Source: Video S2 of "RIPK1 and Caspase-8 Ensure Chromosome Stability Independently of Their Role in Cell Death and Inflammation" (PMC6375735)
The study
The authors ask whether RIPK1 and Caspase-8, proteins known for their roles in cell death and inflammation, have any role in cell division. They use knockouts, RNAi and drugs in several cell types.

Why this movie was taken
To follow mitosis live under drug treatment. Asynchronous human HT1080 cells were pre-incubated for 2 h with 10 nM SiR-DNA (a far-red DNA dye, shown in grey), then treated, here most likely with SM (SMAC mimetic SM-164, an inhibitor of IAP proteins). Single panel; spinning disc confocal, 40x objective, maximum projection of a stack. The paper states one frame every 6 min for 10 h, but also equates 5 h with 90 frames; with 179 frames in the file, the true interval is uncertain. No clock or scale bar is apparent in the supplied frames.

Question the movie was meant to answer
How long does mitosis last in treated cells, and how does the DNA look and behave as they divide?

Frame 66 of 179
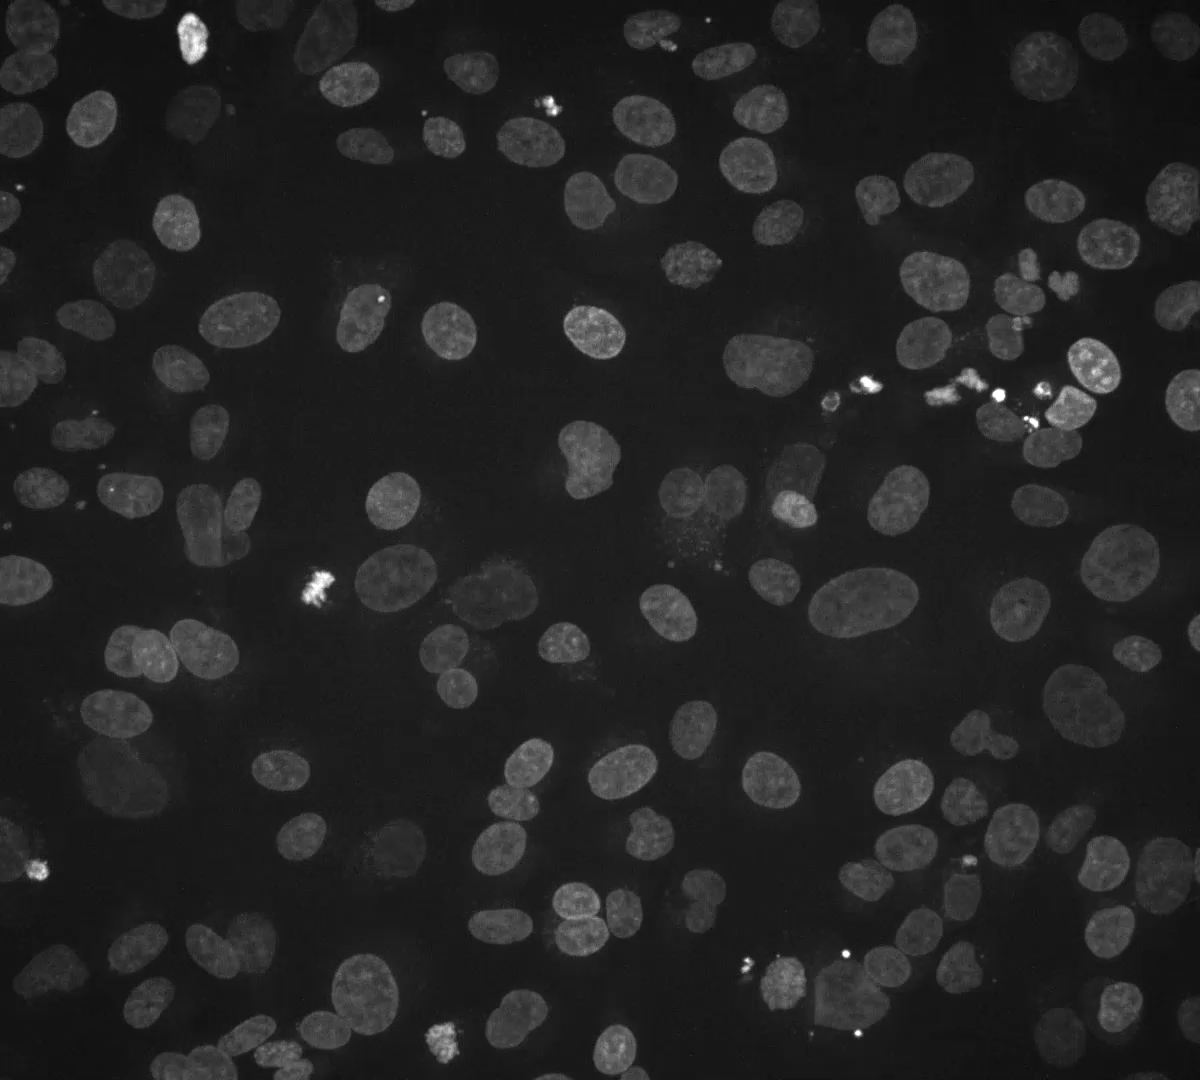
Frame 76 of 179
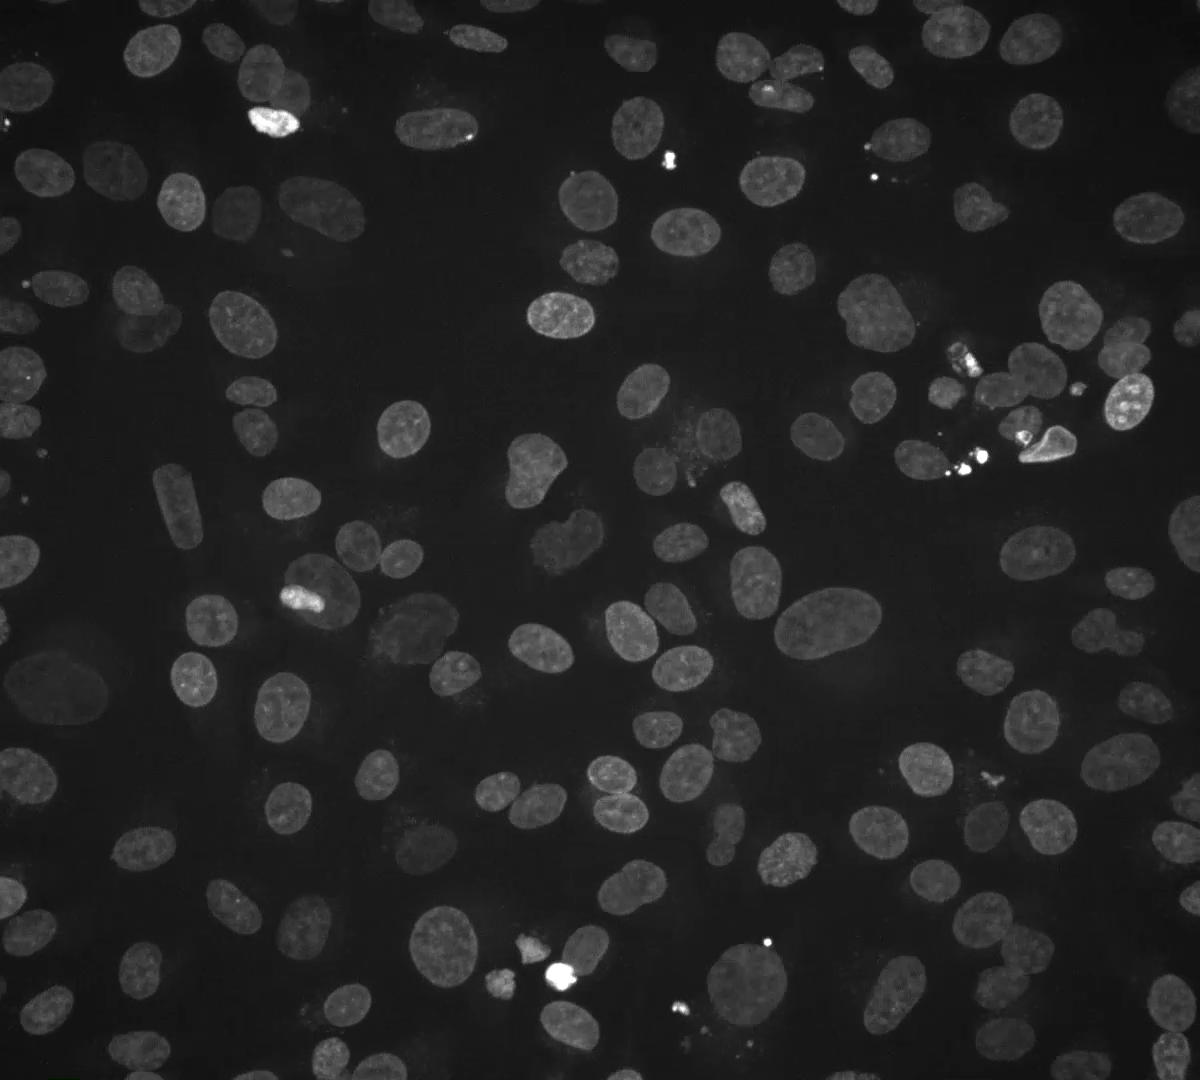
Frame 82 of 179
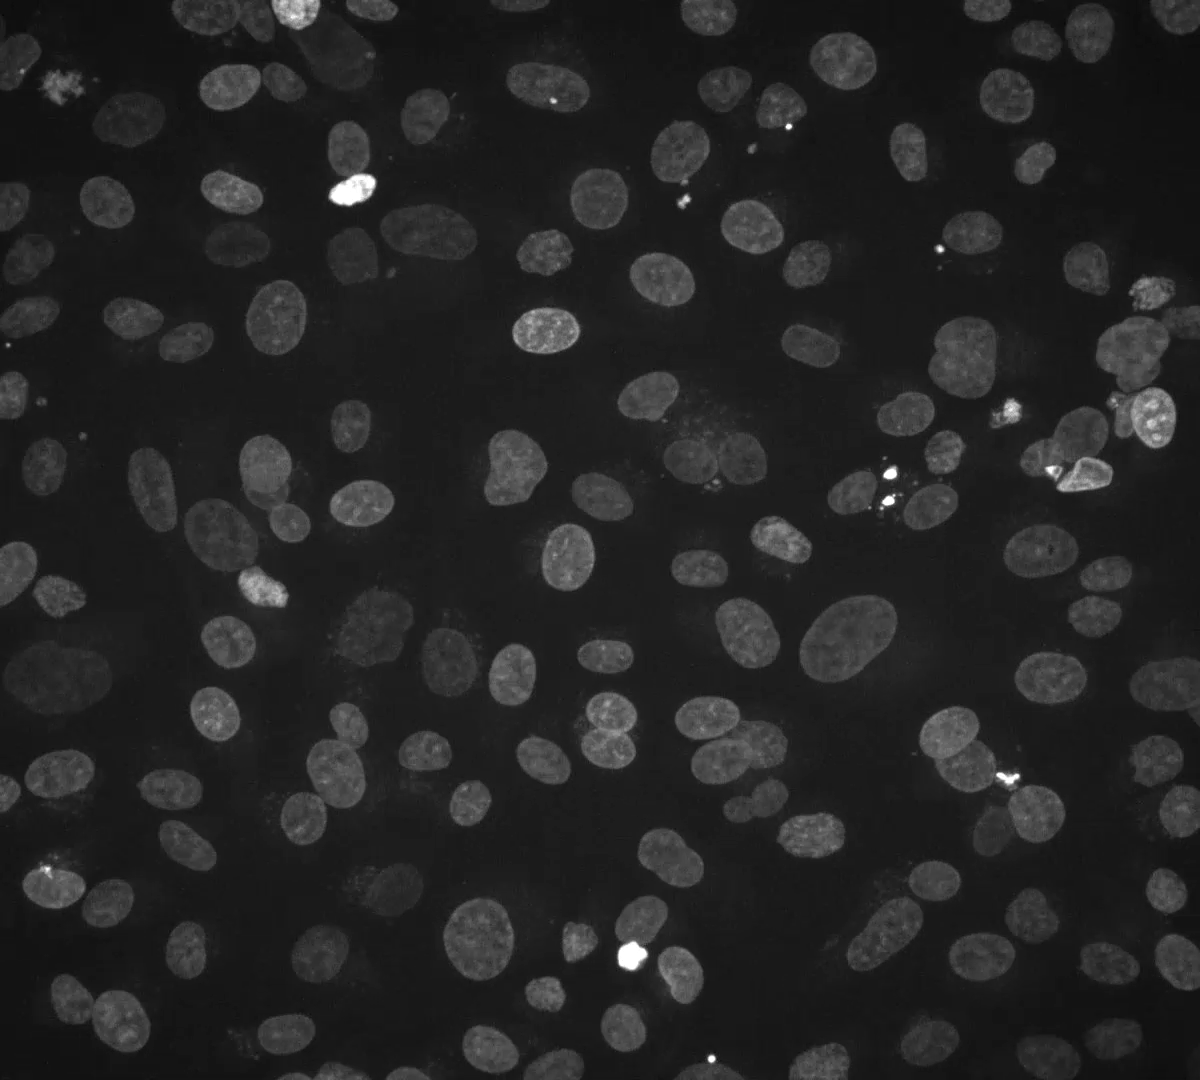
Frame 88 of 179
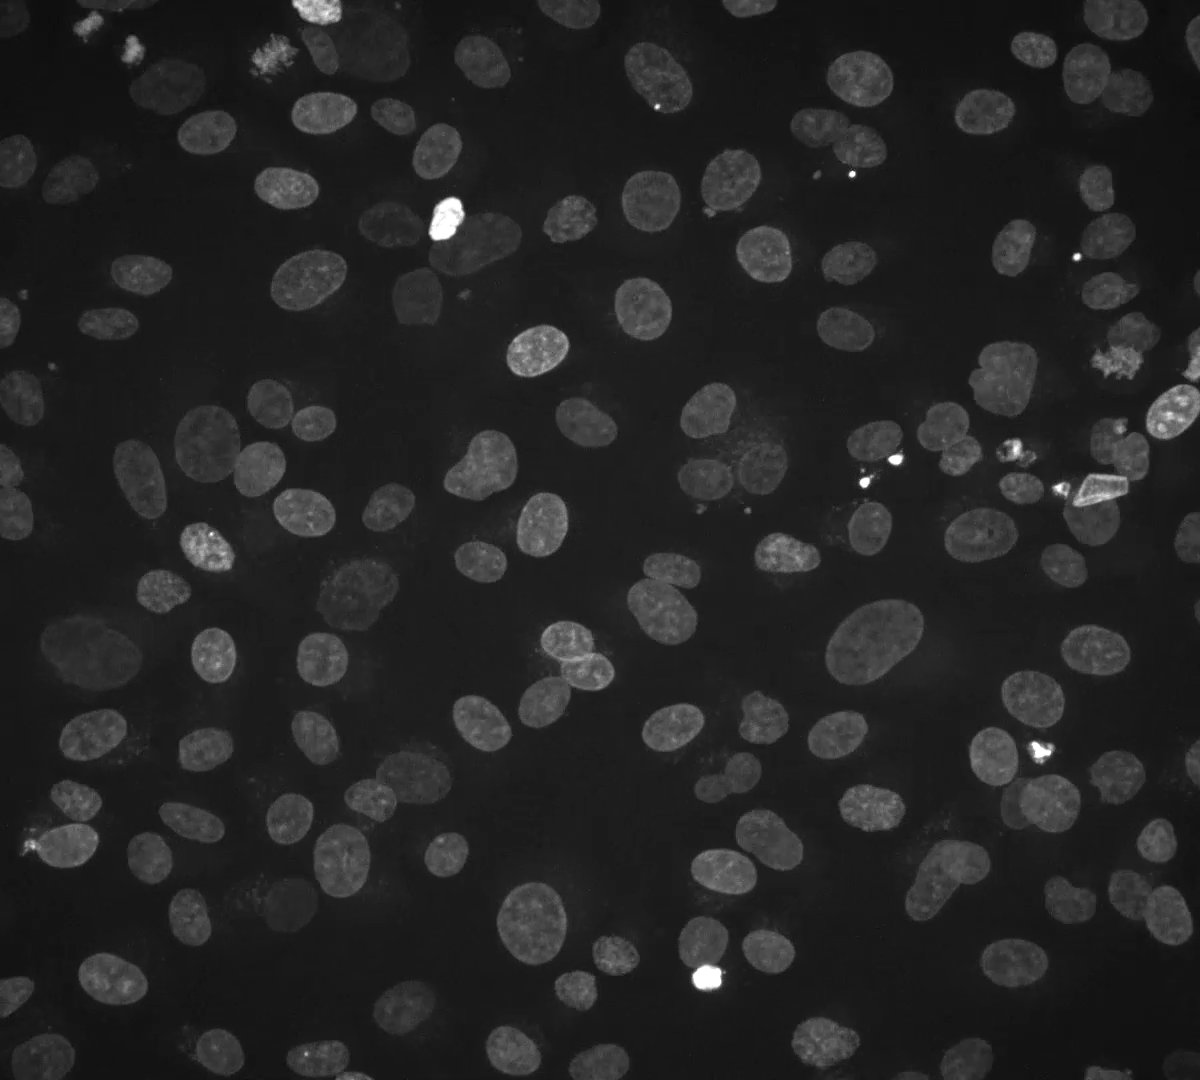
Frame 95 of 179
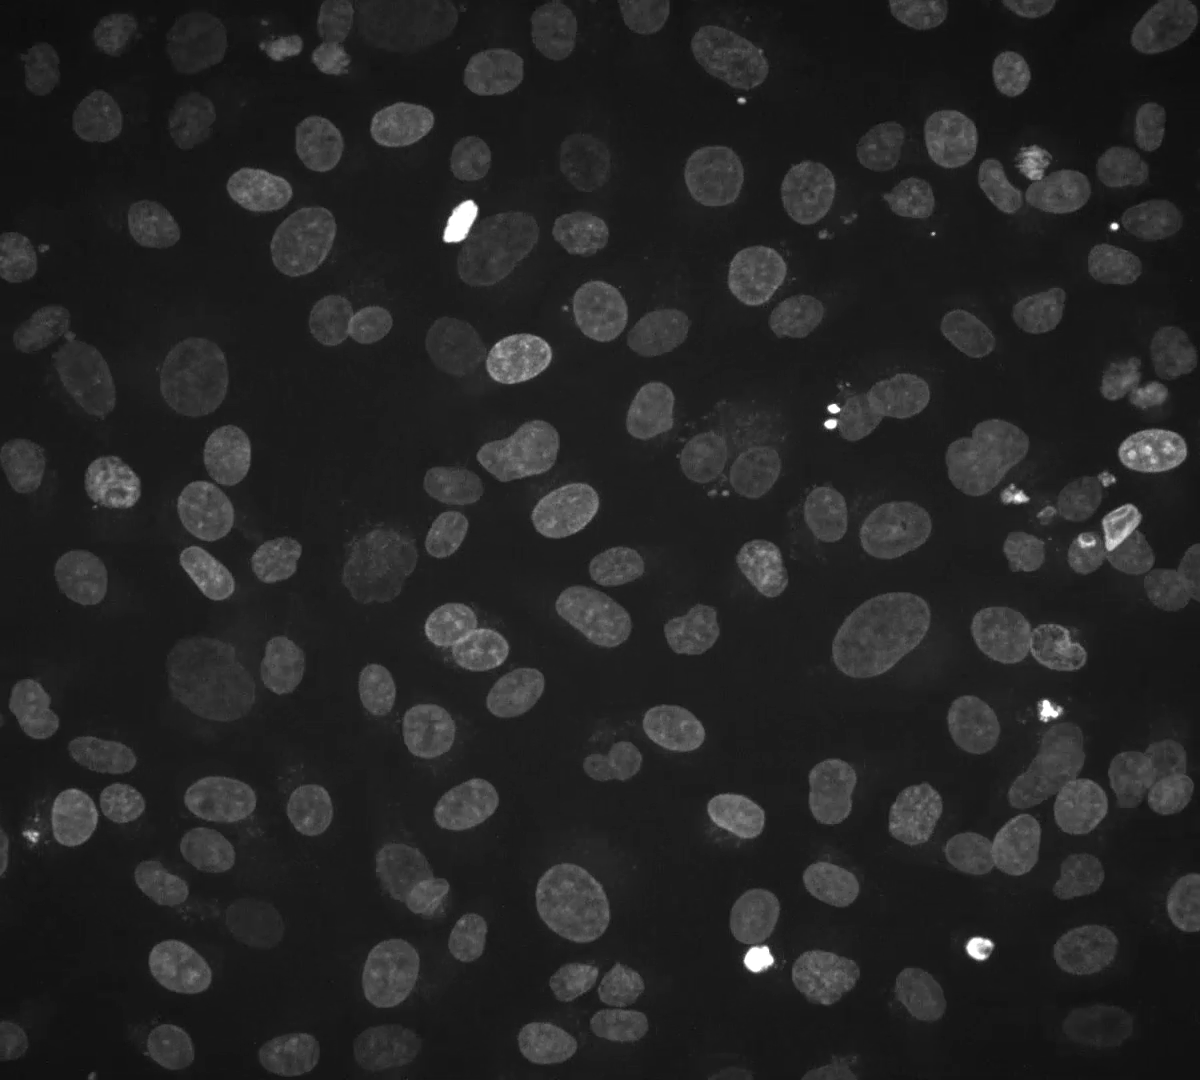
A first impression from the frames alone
Undivided mitoses share a collapse route: ragged plate, then wedge or bar, then one nucleus. SEEN: condensed plates or clusters, usually with projecting arms, narrow through a wedge or streak into one compact mass. In the cells followed longest this loosens into a single coarse nucleus; the last is still one coarse mass at 179. The notes put the retained signal at about 0.9-1.2 of the earlier value, against 0.6-0.75 for a true daughter. The left-hand cell is briefly two-lobed at frame 150 before becoming one mass. KNOWN: slippage normally leaves chromosomes unsegregated without an anaphase attempt, whereas topoisomerase II inhibition can let cells attempt anaphase with catenated sisters that fall back into one nucleus. INFERENCE: the wedge suggests that force is applied, perhaps mostly toward one pole, to chromatids that cannot part. That would be failed anaphase rather than passive slippage. Catenation could also explain the DNA strands and bridges in other cells. The companion films show probable undivided exits too, so dye or light may be the cause instead of SM.

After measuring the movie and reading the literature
Some mitoses collapse back into one nucleus
In about 4 of 24 cell divisions followed in this film, aligned chromosomes drew into a wedge or bar and re-formed one nucleus instead of two; undivided exits also appear in both companion films (1 of about 10 and 2 of about 12), so the drug alone does not explain them, and the cause, possibly the filming dye and light, was not tested.

What cannot be tested comes first. These films show DNA only, with no spindle marker and no dye-free control, so neither the force on the chromosomes nor the cause of failure is measured.

What is seen is an abnormal way out of mitosis. Of about 24 mitoses followed in the main film (plus cells A and C), four end as one nucleus or mass, and a fifth is still one condensed mass at the end. In all five, which the first reader chose for it, the plate draws into a wedge or bar.

Whole-genome retention is shown for three: signal after exit is 1.15, about 0.95 and 0.97 of that before. Six of seven true daughters gave 0.6-0.75; one gave 0.8-0.9. The measure is rough: it dips within mitosis and rises with dye uptake. One further cell kept about 0.8 and is ambiguous.

Failed anaphase is favoured over passive slippage, not proven. The undivided cells spent about 8-14 frames in mitosis; dividing cells took about 5-11, so there is overlap with a tendency to be longer. The wedge or bar lies off the plate axis in both cells tested, but free turning could do that. The best support comes from the SM plus RIPK1 inhibitor film, where 2 of about 12 cells stretch into bridged anaphases and then fall back into one nucleus.

The cause is open. One of about 10 DMSO mitoses also ends undivided with its signal kept. SM is therefore not required. Yet the clear wedge form was seen only in the presumed SM film, and the counts cannot show whether SM raises the rate. Dye and far-red light are shared by all films, and PMC10509460 reports that together they entangle chromosomes and obstruct cytokinesis without lengthening mitosis. Against this, its effect was small at 20 nM and fell sharply at 5-min intervals. Four of the five main-film exits come after frame 90, which fits accumulating light or longer drug exposure.

The source paper partly reports this: some cells finish without daughter separation, and one Fig. 5C cell separates and becomes one mass. Its fixed-cell data support its main claim independently of these films.

What remains new is small: undivided, full-content exits in HT1080, including controls.

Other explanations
1. SM acting through RIPK1/PLK1, failed anaphase or cytokinesis. FOR: the source scores more live anaphase defects with SM than DMSO, supports them in fixed cells stained for DNA, tubulin and CREST, and the clear wedge cases are in the presumed SM film. AGAINST: undivided exits in 1 of about 10 DMSO and 2 of about 12 SM plus RIPK1 inhibitor mitoses. About 25% as main cause; an added effect is not excluded.
2. Passive mitotic slippage. FOR: one nucleus; no separate masses seen in A-C; undivided cells tend to be a little longer in mitosis; one ambiguous cell was condensed about 20 frames. AGAINST: no long arrest in A-E, a plate forms first, and a wedge or bar follows; bridged anaphase is visible in other3. About 20%.
3. Division along the optical axis with a hidden daughter. FOR: projections only. AGAINST: projected light would be kept as separate or split signal, and A, C, D keep 0.95-1.15 as one object; but two exactly stacked daughters would sum the same, and only later movement as one nucleus for about 20 or more frames argues against that. Under 5% for A, C, D; higher for B and E.
4. Cell death. AGAINST: A, C and D decondense and are followed for about 20 frames or more; B and E are less certain. Under 5% for A, C, D.
5. Two sets separate and rejoin between frames. FOR: source Fig. 5C upper SM cell; D two-lobed at 150. AGAINST: none seen in A or C at this interval. About 10%, a variant of failed division.

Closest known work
Nearest: PMC10509460 (opened). SiR-DNA plus 640 nm light entangles chromosomes; severe bridges obstruct segregation and cytokinesis. Same: dye, bridges, normal mitotic length. Different: RPE-1, DLD-1, HeLa and U2OS, 20-500 nM. Left as new: a fully undivided single nucleus with retained content (3 cells measured in the main film, 1 in DMSO, 2 in SM plus RIPK1 inhibitor), in HT1080 at 10 nM; whether the dye causes it is untested.
PMC4686863 (opened): PICH-null cells under mild topoisomerase II inhibition abort cytokinesis and become binucleate. Same: failed anaphase from linked sisters. Different: cause and end state.
PMC5962532 (opened): SiR-Hoechst causes DNA damage responses and G2 delay.
PMC7231051 (opened): topoisomerase II inhibition gives bridged or lagging chromosomes.
PMC2525683 (not opened; abstract opening): without topoisomerase II function, cells fail to disjoin centromeres but exit mitosis on time.

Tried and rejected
An absolute brightness threshold flooded the DMSO film with interphase nuclei and was replaced by one relative to median nuclear level; one serial run gave no output. Tracks jumped between neighbours for B, C (a check 'Cback' is the wrong cell) and E after 171; those values were discarded. Fixed daughter coordinates failed and were replaced in a check, where other1 frame 26 was also unusable because its mother was mistracked. The axis test was completed for A and D only and is not decisive. Mitotic counts and lengths were read by eye from incomplete strips, unblinded, so no rate comparison or significance test is claimed. I first put dye and light at 65% and failed anaphase at 80%; both are lowered because the tests they need cannot be run on these files.

